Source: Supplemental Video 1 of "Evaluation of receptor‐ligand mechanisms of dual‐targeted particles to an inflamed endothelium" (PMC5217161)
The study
The authors coat 500-nm fluorescent polystyrene spheres with controlled amounts of sialyl Lewis A (a selectin ligand), anti-ICAM1 antibody, or both, and test how the coating affects their interaction with inflamed vessel walls in cultured human endothelium, in living mice and in a computer model.

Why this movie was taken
It is the control, with particles carrying isotype-control IgG instead of a targeting ligand. The exteriorised mesentery of an anaesthetised female C57BL/6 mouse (3-4 weeks old) was treated topically with TNF-α; particles were injected by tail vein catheter 3 min later and imaged for about 5 min. Green is particle fluorescence; no cell marker is described. Intravital microscopy, 25× oil objective, acquisition every 10 ms; the frame interval of this file is not stated. Imaged veins were 100-200 µm wide. Particles in adjacent vessels were not counted. No scale bar or clock.

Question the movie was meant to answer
How do particles without a targeting ligand behave in an inflamed mesenteric vein: do they pass with the flow, roll along the wall or stop?

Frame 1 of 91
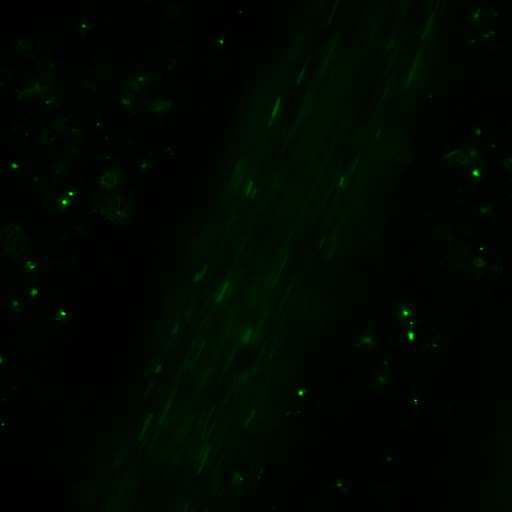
A mesenteric vein carries blood under steady shear across the field, and injected 500-nm spheres travel with it as passive tracers. The vessel is a tube of endothelium around fast-moving plasma, red cells and leukocytes, none of them labelled here, so its lumen is recognisable only by the particles and haze it contains. In other work, TNF-α makes venular endothelium display selectins, which catch and roll leukocytes, and raises ICAM-1, which helps hold them firmly. Three minutes is too short for new protein synthesis, so any early display would probably draw on stored P-selectin and existing ICAM-1. The spheres, probably the isotype-IgG controls, should engage neither receptor, so the movie tests what flow and nonspecific contact do alone.

In this frame the particles are in transit: most signals in the lumen are streaks parallel to the vessel axis, drawn out by movement during the exposure. Their lengths differ, as expected if speed falls toward the wall, though depth and focus also contribute. A few short, compact signals could be slow particles; one frame cannot show rolling or arrest, or the flow direction. The sharp spots outside the vein may be particles held in neighbouring microvessels or tissue, or autofluorescent cells, and say nothing about adhesion to this wall.

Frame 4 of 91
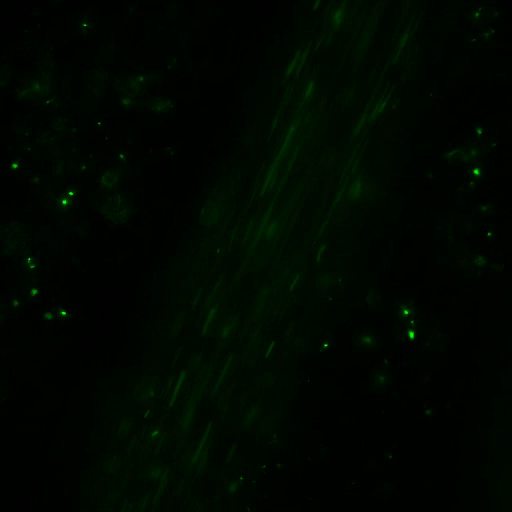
The vein keeps flushing its particles through: each frame shows a new set of axial streaks, and no compact signal well inside the lumen holds its place across all four. Turnover is so complete that streaks cannot be matched between frames, so flow direction and speed remain unreadable. This is what drag would do to spheres with no bond to slow them, consistent with IgG controls.

One small, faint spot at the vein's downfield margin is the exception, staying in place in every frame so far. It could be a particle held on the endothelium without a specific ligand, or something in tissue or a small vessel overlapping the edge.

Other short or rounded signals near the margins probably mark slower plasma by the endothelium, blurred by depth. They are replaced, so slow transit is enough to explain them and rolling is not shown.

Many extravascular spots stay fixed, so they are trapped particles or autofluorescent cells, but others appear and vanish, including compact ones beside the vein. These are probably particles moving slowly through adjacent microvessels, which the study did not count.

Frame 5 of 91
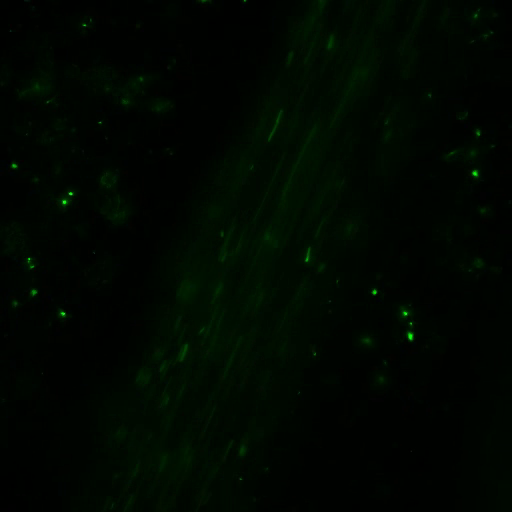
The vein again clears its particles between frames: the axial streaks of the previous frame are gone and others have taken their place. The faint spot at the downfield margin alone keeps its position. Flow still dominates, as expected for spheres without a selectin or ICAM-1 ligand, though one interval cannot exclude contacts that begin and end between exposures.

One short streak toward the vein's margin is brighter at one end. That particle may have slowed during the exposure, by meeting slower plasma or a blood cell or by touching the wall briefly, but a change in focal depth would look the same. A short curved streak lay nearby in the previous frame, but nothing shows it was the same particle, so this is not evidence of rolling.

Beside the vein, one compact spot has appeared and others have vanished while their neighbours stayed, which supports slow or intermittent particle passage through adjacent microvessels.

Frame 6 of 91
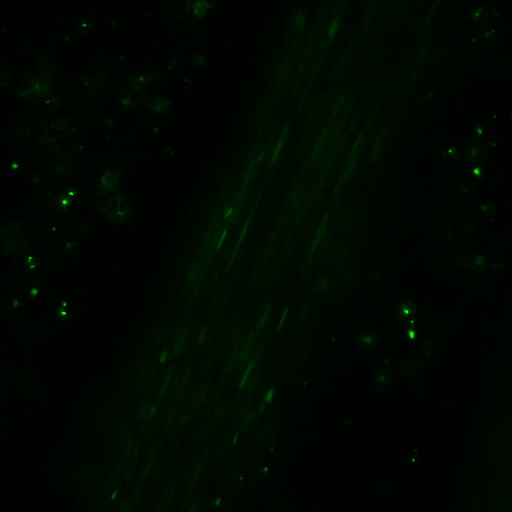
The vein has again exchanged its moving particles. The short streak with one bright end is gone, so whatever slowed or brightened that particle did not hold it there. Streaks of different lengths now lie across the lumen, several short and bright ones toward the margins, where plasma is expected to flow more slowly. Drag still accounts for this without any receptor bond.

The small, faint spot at the vein's downfield margin keeps its place, as it has since the first frame, while particles in the plasma turn over completely. It could be a particle held on the endothelium without a specific ligand, or one in tissue or a small vessel lying over or under the edge. Persistence alone cannot separate these or establish firm adhesion.

Outside the vein, a bright compact spot has vanished and others have appeared while neighbours persist, fitting intermittent passage through adjacent microvessels.

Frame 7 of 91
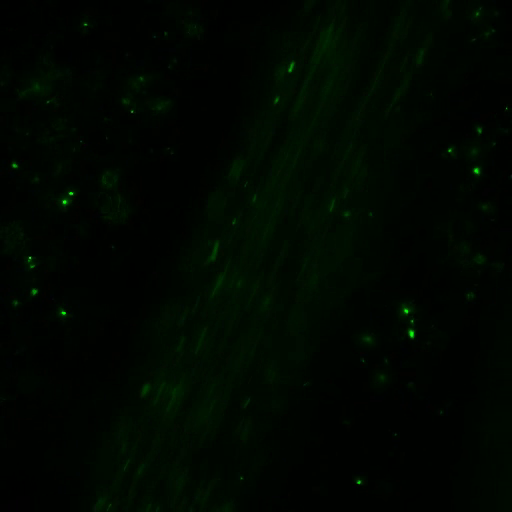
The vein's flow is sorting particle speed by position: along one wall several particles leave only short marks, while longer, fainter streaks fill the middle of the lumen. That fits shear, with plasma slowed by drag at the endothelium and faster toward the axis, so slow margin particles need no receptor bond. All the distinct streaks of the previous frame have been replaced.

Near the opposite margin, two rounded, almost unstreaked spots have appeared. These particles barely moved during the exposure, so they could be in very slow near-wall plasma, briefly touching the endothelium, or in a small vessel at another depth; one frame cannot decide.

The small spot at the downfield margin has now held through all seven frames, making a retained object more plausible, though whether it sits on this endothelium is still unknown. If it does, the contact is probably nonspecific.

Beside the vein, one of a close pair of spots has gone while its partner stays, again fitting intermittent microvessel passage.

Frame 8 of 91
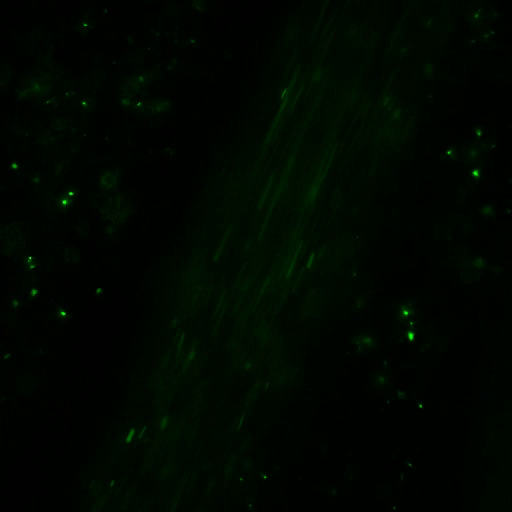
The vein has carried off the slow particles of the previous frame, including the two rounded ones near the margin, so whatever slowed them did not hold them in place. No streak can be followed with confidence between frames, so this shows release or transit, not rolling.

The speed sorting I described last time now looks less tidy. The row of short marks along one wall has cleared, and a short, bright streak there lies against a much longer, fainter one. In a tubular vein, the view overlays plasma at different depths, so a particle near the upper or lower endothelium can appear beside a faster one deeper in the lumen. Shear still explains both.

The small spot at the downfield margin persists as it has from the start, still of uncertain depth, and another has appeared close by; one sighting cannot show capture. Several compact spots have also newly appeared in the surrounding tissue, probably particles passing through microvessels.

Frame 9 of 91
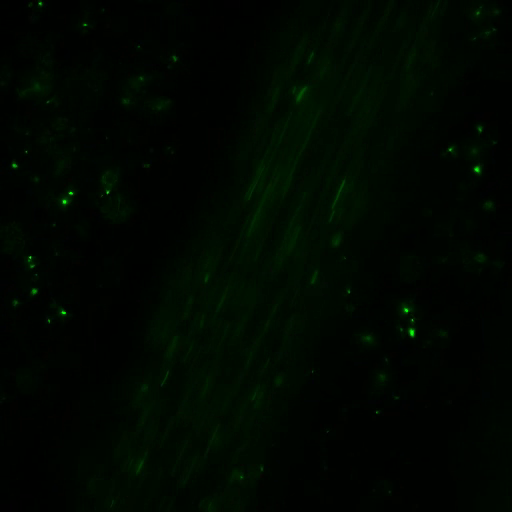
The vein keeps replacing its moving particles, and the flow still explains their range of speeds. New short, bright streaks and a few rounded, out-of-focus particles lie toward the margins, while longer, fainter ones fill the lumen. One streak near the wall is stepped sideways partway along. A particle jostled by a passing blood cell could do this, but the break falls on the video's compression grid, so it is not good evidence of sideways motion. A short streak there resembles one in the previous frame but does not lie downstream or upstream of it along the axis, so it is probably another particle rather than one rolling.

The small spot at the downfield margin holds for a ninth frame. Its recent neighbour is not in the same place, so it has moved or been replaced and was not firmly held.

Persistent spots on that side of the vein shift slightly together, while those on the other side barely move. The mesentery itself is probably flexing with breathing, gut movement or pulse, so such small displacements are not particle rolling.

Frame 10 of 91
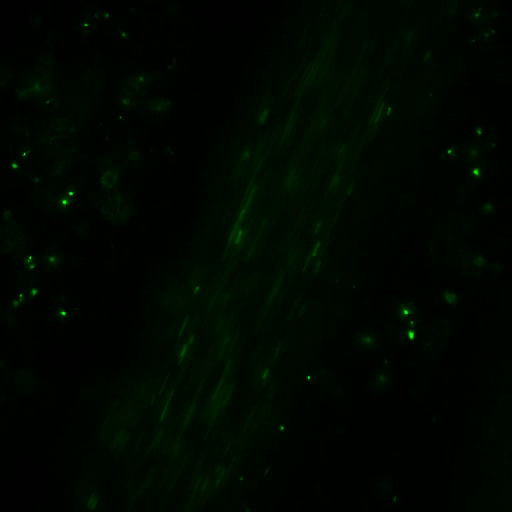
The vein has exchanged its moving particles again, and its speed profile shows more clearly: short, bright marks now lie along both margins, while longer, fainter streaks run between them. Plasma slowed by drag at the endothelium explains this on both sides without receptor bonds. The stepped streak and the rounded particles of the previous frame are gone, so neither led to capture. A mark near one wall lies close to where another was, but with so many candidates they cannot be paired, and rolling is not shown.

The small spot at the downfield margin holds for a tenth frame, though dimmer. It shifts slightly with the persistent spots on that side, suggesting that it is attached to flexing vessel or tissue rather than drifting in plasma; its depth remains unknown.

Two sharp spots have appeared just outside that margin, while others across the tissue have come and gone. These are probably particles in microvessels, not wall capture.

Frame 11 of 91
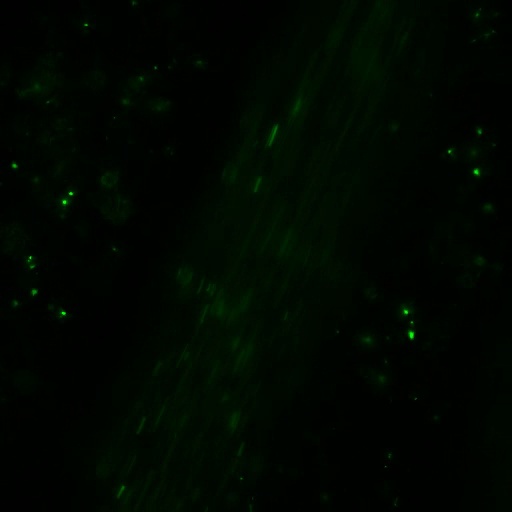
The vein again sheds all its distinct moving particles, and no unambiguous capture has occurred. Near one wall, a rounded, out-of-focus particle barely streaks, while short marks lie just inward of it and broader smears farther in. This fits plasma speeding up away from the endothelium, though differences in focal depth could contribute. The rounded particle is new, so one frame cannot tell slow drift from brief contact.

The opposite margin has lost most of its short, bright marks, so the two-sided pattern of the last note does not hold in every frame. Only a handful of slow particles lie beside either wall in any one exposure, so chance alone can leave a margin nearly empty.

The two sharp spots just outside the downfield margin have both gone, which supports passage through microvessels rather than firm adhesion. The small spot at that margin remains for an eleventh frame. It is still the one candidate for retention, but its depth is unresolved.

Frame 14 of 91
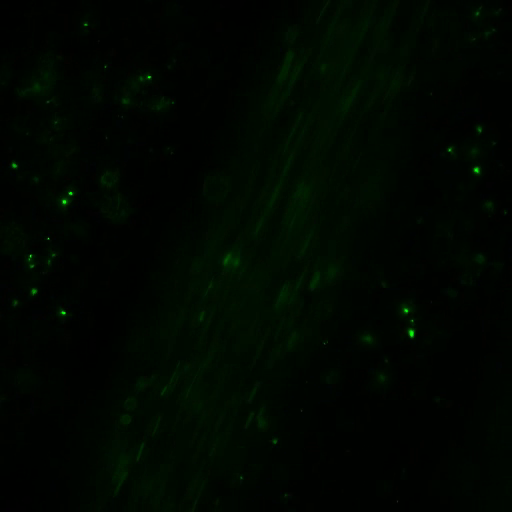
The vein keeps carrying its particles through without visible capture. Partway through the interval, one short near-wall signal looked hooked beside straight axial streaks, then was gone. A red cell or a leukocyte at the wall could deflect a particle this way, but both are unlabelled, and the blocky compression around this small signal could distort its shape, so deflection is only a guess. A streak with one bright end appeared farther along the same wall and also vanished, so any slowing there was brief.

Two short, broad signals now lie side by side near that wall, and rounded, out-of-focus particles sit farther along it. They moved little during the exposure, but all are new, so slow plasma explains them as well as contact does.

The small spot at the downfield margin persists for a fourteenth frame, at uncertain depth. Another lies near that margin, where others came and went, so it is not yet a capture.

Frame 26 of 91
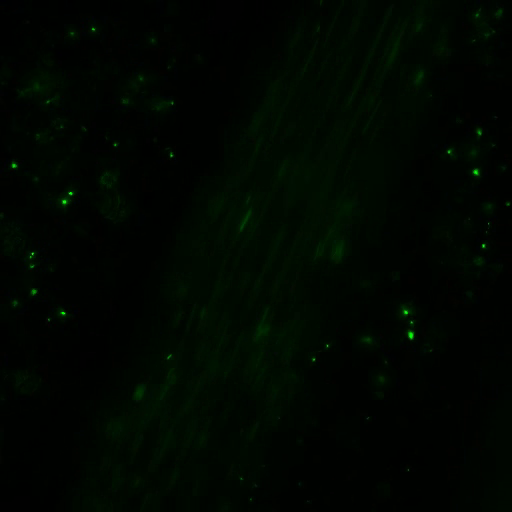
The vein still clears its particles, but one of them gives the best sign so far of slow movement along a surface. In frames 15 to 18, a compact spot stayed on the same line inside the lumen, toward the downfield wall, and crept along the axis by about a tenth of the vein's width (10-20 µm for a vein 100-200 µm wide), then was gone. Streaks from other particles may overlap it in two of those frames. It may have dragged or rolled on the upper or lower endothelium without a specific ligand, or crept through a small vessel overlying the vein; either way it was not held.

The side-by-side pair and rounded particles flagged last time are gone, and other short or broad signals repeatedly replaced them, so slow plasma beside the endothelium explains those.

The second spot near the downfield margin has gone, so it was not firmly held. The original spot remains, shifting barely, which strengthens the case for a lodged object but still not for this endothelium.

Just outside the vein, a close pair appeared and then sat farther apart, probably particles moving slowly through an adjacent microvessel.

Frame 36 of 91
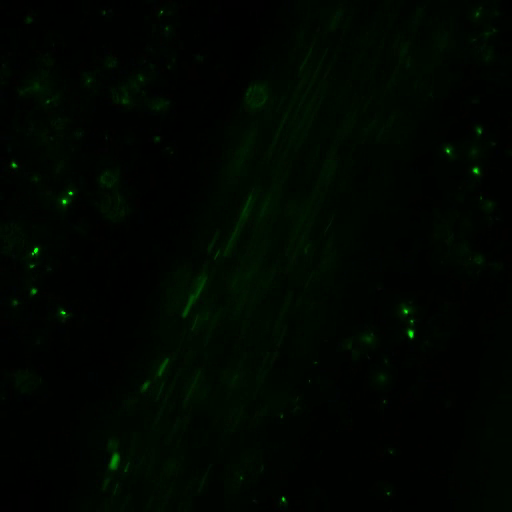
The vein still clears its particles, and fewer are now arriving: the haze of moving spheres in the lumen is about a fifth dimmer than at the start and distinct streaks are fewer, while long-held tissue spots on either side have not faded. Fading of the dye would have dimmed those too, so spheres are probably being removed from the circulation elsewhere. In mice, liver cells strip most virus-sized particles from blood within minutes (PMC5256111).

A file of short, bright marks lies along one wall, though that wall was almost empty one frame earlier. All were replaced between frames, so none shows capture or rolling. The shortest lie outermost and longer streaks inward, as expected if drag slows plasma at the endothelium.

A barely streaked ring has appeared at that margin. It is probably an out-of-focus particle, whose depth and contact with the wall cannot be judged. A bright, broad signal farther along the same wall is also new, so slow transit remains enough to explain it.

The spot at the downfield margin is present, at the same uncertain depth. In the tissue, one cluster brightened midway and stayed bright, perhaps because a particle lodged in a microvessel there. The close pair beside the vein has gone, fitting slow passage.

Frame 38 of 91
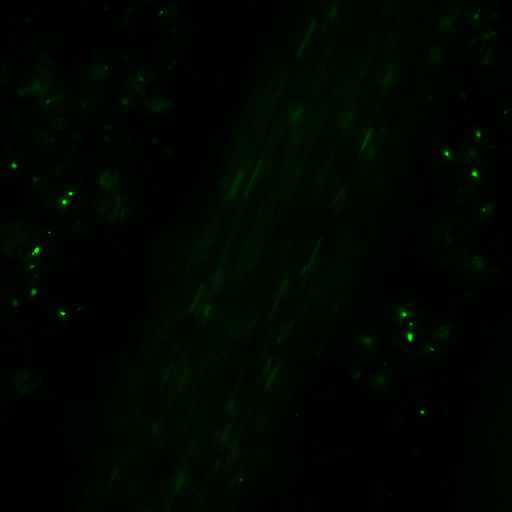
The vein has carried off the slow particles along the first wall, with still no capture. The file of short, bright marks there thinned within one frame, and the ring-shaped and broad signals went with it, so neither was firmly held. Short streaks then became more prominent along the opposite side, and a few now lie on each. Only a handful of slow particles pass beside either wall in any exposure, so independent arrivals can produce such a swing without any change in how the blood supplies the near-wall plasma.

Successive short marks near that wall do not line up along the flow axis, so they are probably different particles rather than one rolling. A rounded particle there also vanished after one frame.

The spot at the downfield margin persists, shifting slightly with the tissue on that side, so it still looks anchored at unknown depth. A bright spot farther along that edge has gone and others have appeared outside the vein, fitting microvessel passage.

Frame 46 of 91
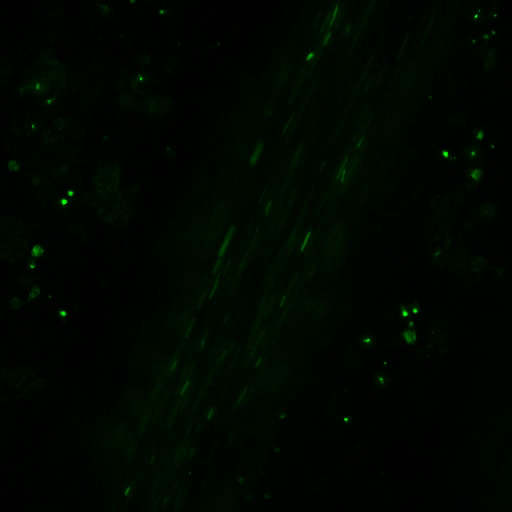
The vein still clears its particles without visible capture, but over frames 40 to 43 the depth in view changed and then held. Several long-lived extravascular spots spread into soft discs while others nearby sharpened. The mesentery settled or the operator refocused; the frames cannot say which.

The vein itself looks different as a result. The two bands of short, bright marks now lie closer together, and bright marks, almost absent from mid-lumen before, are seen there in most frames. The plane probably now cuts the tube nearer its upper or lower endothelium, where slow plasma spans more of the width. These added slow marks should therefore not be read as more particles reaching the wall. They crowded the lumen in frames 43 and 44, were sparse in the next, and now lie in files toward both margins. A blunt, compact mark near one wall is new, so contact is unproven.

The downfield-margin spot remains but has softened with some of the tissue spots, suggesting it is anchored near their depth, though not necessarily on this endothelium. Outside, a spot has newly appeared beside a persistent one, fitting microvessel passage.

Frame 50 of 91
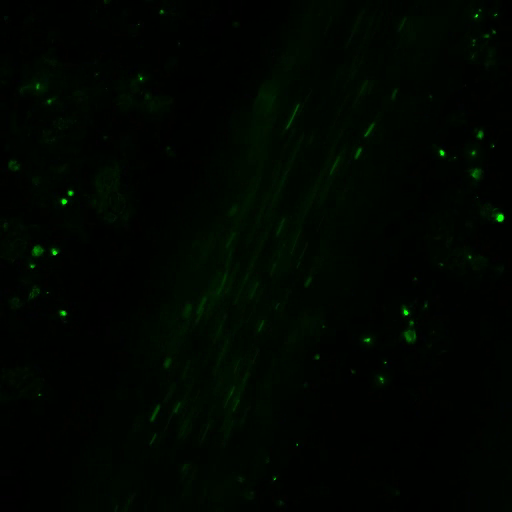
The vein still clears every distinct particle without visible capture. Short, bright marks thinned on both sides until few remained, returned first along one wall and now also lie in a file near the other. Extravascular spots kept the same focus, so no new change of plane is involved. With only a handful of slow particles beside each wall per exposure, random arrivals are enough to explain these rises and falls. The blunt mark from the last note has gone, so it was not firmly held.

The downfield-margin spot persists, still soft and of unknown depth.

Outside the vein, a large, bright object appeared in frame 49 and moved slightly by frame 50 while its neighbours stayed put, so tissue motion does not explain it. It is probably a slow particle or cluster in a microvessel, or perhaps a leukocyte carrying particles. Two rounded spots just beyond the vein's edge came and went, fitting passage.

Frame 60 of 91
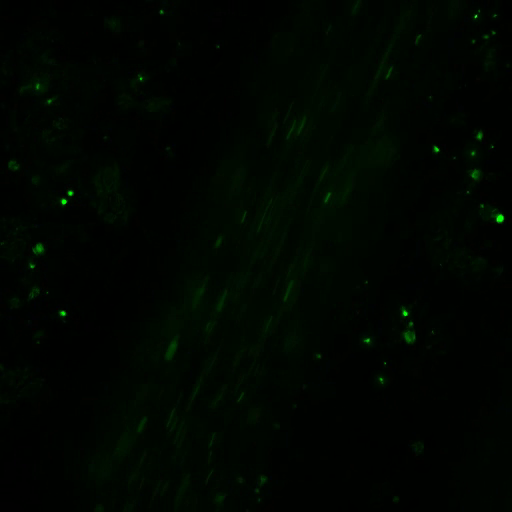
The vein again clears every distinct particle without visible capture. Its near-wall layer held few bright marks early on. Later a file of short ones formed along the downfield side, but these were carried off by the next frame. A broad, bright streak near the opposite wall is new, and its elongation shows movement during the exposure, so slow plasma still explains it without a receptor bond.

The clearer stop-and-go behaviour lies outside the vein. One bright spot beside a persistent neighbour held for several frames, then left. Single spots followed successively nearer the vein, possibly the same particle freed into a microvessel. On the other side, a long-held bright spot moved toward the vein in small hops, the largest around frames 57 to 59, while its neighbours stayed, so tissue flexing does not explain it. It could be a particle inching through a narrow vessel, or one carried by a crawling leukocyte or tissue phagocyte; neither cell is labelled.

The large, bright object noted last time now stays put, suggesting it has lodged. The downfield-margin spot also persists, at unknown depth.

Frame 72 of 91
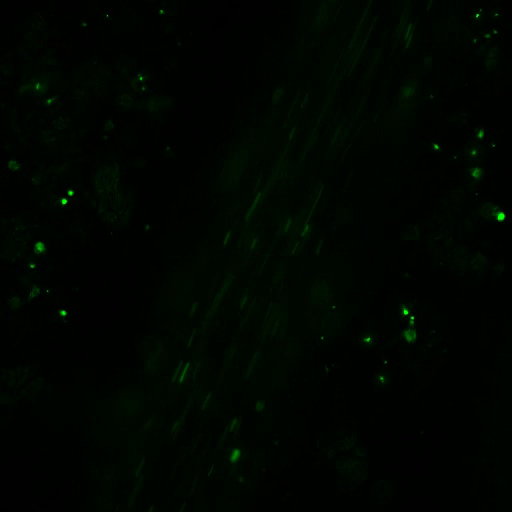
The vein again clears its particles without demonstrated capture, although several slow or nearly stationary for an exposure appeared in turn. Two blurred particles near one wall were followed two frames later by a similar pair farther down the same axis, but neither was seen in the frame between, so they are probably different particles. Later, a compact, unstreaked spot appeared within the lumen and was gone soon after. That particle may have briefly touched the upper or lower endothelium; a nearby short mark is offset across the axis, so it does not show rolling.

Short marks now cluster in mid-lumen, as expected with the plane nearer the vein's roof or floor. A bright, compact object with a rounded neighbour lies near the downfield side. A dimmer, similar object lay a short way along the axis one frame earlier, so this particle may be moving slowly, but two sightings cannot show it. The lumen haze is now about two-fifths dimmer than at the start, so circulating spheres are still being lost.

The soft downfield-margin spot remains at unknown depth, but small spots close to it have left, suggesting passage. The large object outside still keeps its place, strengthening the case that it has lodged there rather than in this vein.

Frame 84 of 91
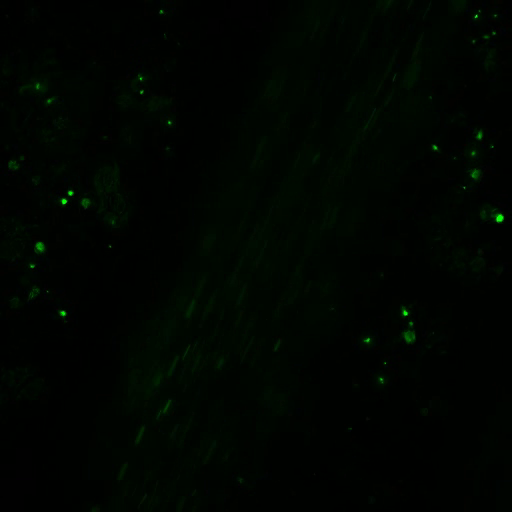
The vein still clears its particles without demonstrated capture. The bright, compact object near the downfield side was gone in the next frame, and a similar one appeared a short way along the flow axis in the frame after that, then none. A single particle creeping on the endothelium should have been visible throughout, so these are probably two particles in slow plasma, and they do not show rolling. A rounded particle near the opposite wall also came and went. Now few bright marks remain in the core, and most short streaks lie in a file along that wall; random arrival of few particles is enough to explain this.

The clearest arrest is outside the vein: a rounded object appeared beside a persistent pair in frame 76, shifted slightly, then held its place from frame 77 to the end of the interval. It probably lodged in a microvessel, perhaps as a cluster or leukocyte-borne. Just beyond the downfield edge, a spot lingered with small displacements unlike its steady neighbour, then left, fitting hesitant passage.

The soft margin spot persists, its depth unresolved.

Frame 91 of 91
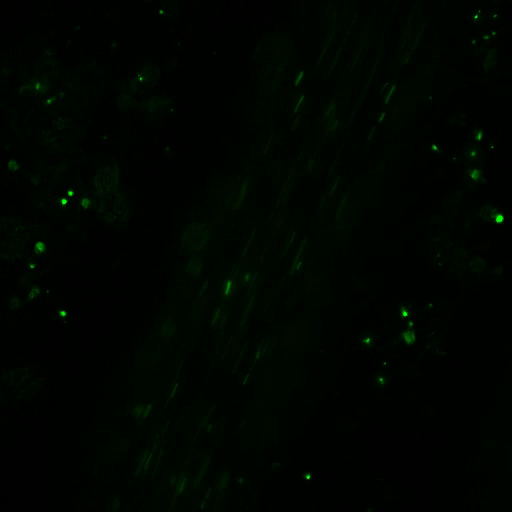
The vein ends the movie still passing its particles along without demonstrated capture, and with far fewer in circulation: the lumen haze is now about half as bright as at the start, while stationary spots in the tissue have kept their brightness. Short, bright marks lay along both sides, then mainly one wall, thinned until few remained, and now line both sides with longer, fainter streaks between. Slow near-wall plasma with random arrivals explains this. A compact, unstreaked particle near the downfield wall was soon gone, so any contact was brief.

Outside, the rounded object beside the persistent pair keeps its place, supporting lodging. Other spots left, two rounded ones appeared briefly, and a bright one is new beyond the downfield edge. Across the movie, such passing spots fall on narrow, branching lines, as expected for microvessels.

The soft margin spot persists to the end, the one object in the lumen's outline that never moved on. Otherwise the particles chiefly pass with flow; rolling is not established. That is expected without a targeting ligand, but this movie alone cannot show that the endothelium was activated.

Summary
The mesenteric vein carries 500-nm spheres in its plasma, and drag sets their speed unless something at the endothelium holds them. The file gives no interval, so times are frame numbers. From frame 1 to 91, particles in the lumen streak along the vessel axis and are replaced by the next frame. Short, bright marks concentrate in a band inside each margin, with longer, fainter streaks between, as expected for plasma slowed near the endothelium. The number beside each wall varies from frame to frame as random arrivals would, with no sign of bursts or of alternation between walls. The depth in view changed over frames 40–43; afterwards slow marks also appear in mid-lumen, probably because the plane lies nearer the vein's roof or floor. The lumen haze falls steadily, to about half by the end, while stationary spots keep their brightness, so circulating spheres are probably being cleared. Outside the vein, passing spots trace narrow, branching lines, probably microvessels. A large object arrived in frame 49 and a rounded one in 76; both then stayed.

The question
Particles, listed in the supplement as Control IgG, pass with the flow. Only one object within the lumen's outline keeps its place: a faint spot at the downfield margin, present in all 91 frames. It moves with the tissue on that side, but its depth is unknown and it may be tissue autofluorescence. Rolling is not established. The best candidate is a compact spot that crept along the axis over frames 15–18, then vanished; the bright objects of frames 72 and 74 were absent in 73 and are probably two particles. In the study's movies of particles I and J, many spots hold their place in the lumen, so arrest is visible when it occurs, though frame intervals may differ. In the same type of preparation, veins were chosen for leukocytes already rolling before TNF-α, and anti-P-selectin particles adhered within 5 minutes (PMC8059934). Brief contacts could still fall between frames, and no marker shows this endothelium's activation.

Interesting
1. The circulating pool shrinks while little is held here, so uptake elsewhere may limit how long targeted particles can find the wall. In mice, liver cells removed about 97% of virus-sized particles within 10 minutes (PMC5256111). Fairly sure of the fall, unsure of its cause: haze may include free dye. Test with timed blood samples and liver imaging, with and without phagocyte depletion.

2. Objects outside the vein stop or hop without a ligand: the large one stays from frame 50, the rounded one from 77, and a long-held spot hopped toward the vein, mainly in frames 47–59, then stopped. Microvessels may trap clusters, or leukocytes may carry particles. Fairly sure of the movements, unsure where they occur. Test with labelled endothelium and leukocytes, and size checks for aggregates.

3. One particle crept about a tenth of the vein's width over frames 15–18. Ligand-free spheres may drag briefly on endothelium or a slow leukocyte, or it lay in an overlying small vessel. Low confidence, from one event. Test with faster imaging in several planes and labelled leukocytes, counting such events with and without TNF-α.

